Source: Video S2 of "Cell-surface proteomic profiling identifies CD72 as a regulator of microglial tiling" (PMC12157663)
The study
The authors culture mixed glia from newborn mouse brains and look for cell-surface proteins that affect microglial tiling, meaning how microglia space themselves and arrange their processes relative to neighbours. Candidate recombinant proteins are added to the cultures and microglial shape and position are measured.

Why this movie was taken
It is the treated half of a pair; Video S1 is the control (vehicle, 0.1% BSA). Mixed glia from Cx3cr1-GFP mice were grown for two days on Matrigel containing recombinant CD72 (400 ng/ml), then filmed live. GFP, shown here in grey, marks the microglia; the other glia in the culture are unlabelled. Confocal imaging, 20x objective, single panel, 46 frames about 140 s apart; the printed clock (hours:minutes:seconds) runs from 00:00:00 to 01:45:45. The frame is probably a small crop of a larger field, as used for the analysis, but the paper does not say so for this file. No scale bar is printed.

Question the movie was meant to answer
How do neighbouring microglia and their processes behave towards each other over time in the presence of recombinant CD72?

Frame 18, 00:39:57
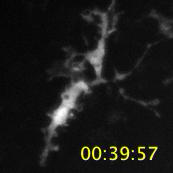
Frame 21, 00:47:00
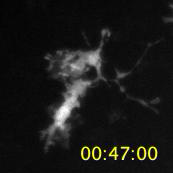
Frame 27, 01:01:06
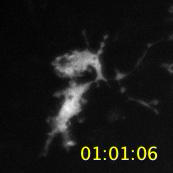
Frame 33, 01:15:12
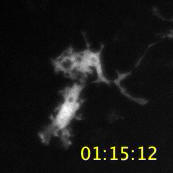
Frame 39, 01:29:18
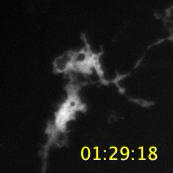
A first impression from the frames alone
A branch that looks severed keeps its place for about half an hour, then is refilled as a stub grows toward it. Seen: from about 39:57 the lower branch's root fades to a bead and gap, while its outer segment stays in place with a similar outline. At 1:08:09-1:10:30 a blunt stub grows from the cell base toward the bead. By 1:15:12 the stub is gone, and the branch is thick, continuous and without its forked tip. Later it thins again. Inference: a membrane tether probably kept the outer segment alive and the stub delivered a bolus of cytoplasm. Reconnection of a truly detached fragment is a less likely but more striking option. Either way, thin or faint processes in still images may be undercounted.

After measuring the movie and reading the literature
A branch that looks severed is probably tethered
In one cultured microglia, a side branch thins until it looks cut off for nearly half an hour, but faint links to the cell show up in many of those frames, so it was probably thinned rather than severed before it shortened and filled out again.

This is one branch of one cell, and no membrane label, photobleaching or z-stack is available; continuity of cytoplasm and the cause of the thinning are untested.

The dimmer microglia carries a small arbor on its right side: a junction from which an upper and a lower slender branch leave. The lower one begins to bead at about frame 13, and at frame 18 its necks dim sharply at the cell base and between junction and bead. The bead and an outer segment roughly 40 um long keep their place through frame 29. Neighbouring structures and a static blob stay steady, which argues against focus loss or display scaling. By threshold the outer segment is separate in 10 of 12 frames, against 0 of the 17 before.

It was probably thinned rather than severed. Averaged gap frames show a narrow ridge on both sides of the bead, beyond the bead's own blur. Frame by frame, after allowing for blur from both ends, both links on either side of the bead are detected in 5 of 12 frames, and the longest stretch without both is three frames, about seven minutes. This test also cuts the other way: frames 18, 19 and 22 give no evidence of a thread at the junction, so a brief break and re-fusion remains possible. A half-hour severing does not.

The refilling is less tidy than first described. A blunt stub appears at frames 30-31. Its body ends well short of the bead, though a fine extension in frame 30 comes within a few pixels, and it is gone at frame 32; the root refills along the old route through the junction. Meanwhile the outer segment shortens by about a third with no clear gain of GFP, so early thickening is largely redistribution. At frame 34 its GFP rises by about half while junction and upper branch do not brighten. Later frames exceed the gap maximum in 10-12 of 13, depending on threshold, but one mask gives a much weaker gain. New cytoplasm probably arrived; that the stub supplied it is not shown. The branch separates again in four later frames.

The control movie shows none of this in the same window (0 of 12 frames), but its processes are thicker, and one cell pair cannot test CD72.

The source paper scores contact between cells, not branches, and prints both states in Figure 4E without comment. The nearest opened paper describes beaded, apparently fragmented microglia as dystrophic. What remains new is one live, reversible example: a modest caution about reading breaks in still images.

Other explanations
1. Brief true break and re-fusion, probably a few frames at most (about 10%). For: no thread evidence at the junction neck in frames 18, 19 and 22; detached in 10 of 12 frames by threshold. Against: links seen in 20-21, averaged ridge, unchanged course. A half-hour severing is about 2%.
2. Root leaving focus with unchanged thickness (about 5%). For: the time-lapse Methods do not state a z-stack. Against: bead, junction and outer segment on either side stay sharp and a static blob is steady.
3. Display, bleaching or compression (about 2%). For: codec blocks are visible at this low signal. Against: local, reversible changes.
4. Thickening is only shortening and redistribution, with no net new GFP (about 20% as the whole account; certainly part). For: no gain through frame 33; the mask-dependent result of; large earlier fluctuation. Against: +49% at frame 34 at all three thresholds, with junction and upper branch steady.
5. Fragment of another cell (about 2%). Against: thick continuous link in frames 1-12.
Rivals 1-3 and 5 compete with the tether; 4 concerns only the refill.

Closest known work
Nearest opened: PMC7439004 (keyword passages), rat microglia after binge alcohol, with beaded processes read as partial fragmentation in dystrophic cells. Same: beads and apparent breaks. Differs: read there as dystrophy. What is left as new: one live example in which the beaded, broken-looking state reverses.
PMC10167995 (opened, keyword passages): severed C. elegans axon pieces rejoin by fusion. Same: the striking alternative. Differs: laser-cut neuron.
PMC7982483 and PMC12993954 (opened, keyword passages): microglial process and filopodia motility; no bead-and-refill sequence in the passages returned.
PMC3267745 (opened, keyword passages): glial time-lapse in culture; nothing comparable found.
PMC4490561 (listing only): beads-on-a-string in dying monocytes, where beads shear off. PMC5591308 (listing only): nanotubes are hard to see.
From memory only, not found by search: electron microscopy of seemingly fragmented Iba1-labelled microglia joined by thin bridges; if confirmed it would be the closest match.

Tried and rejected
Unbroken half-hour gap: rejected, links are seen in frames 20-21 and both necks pass in 5 of 12 frames. Proof of a thread in every frame: failed, 7 of 12 do not show both links. Stub bridging to the bead: not shown; a fine extension in frame 30 comes close. Simple one-step bolus: timing fits poorly. CD72 effect: not claimed, one movie each. Ten literature searches gave no direct description of this sequence.

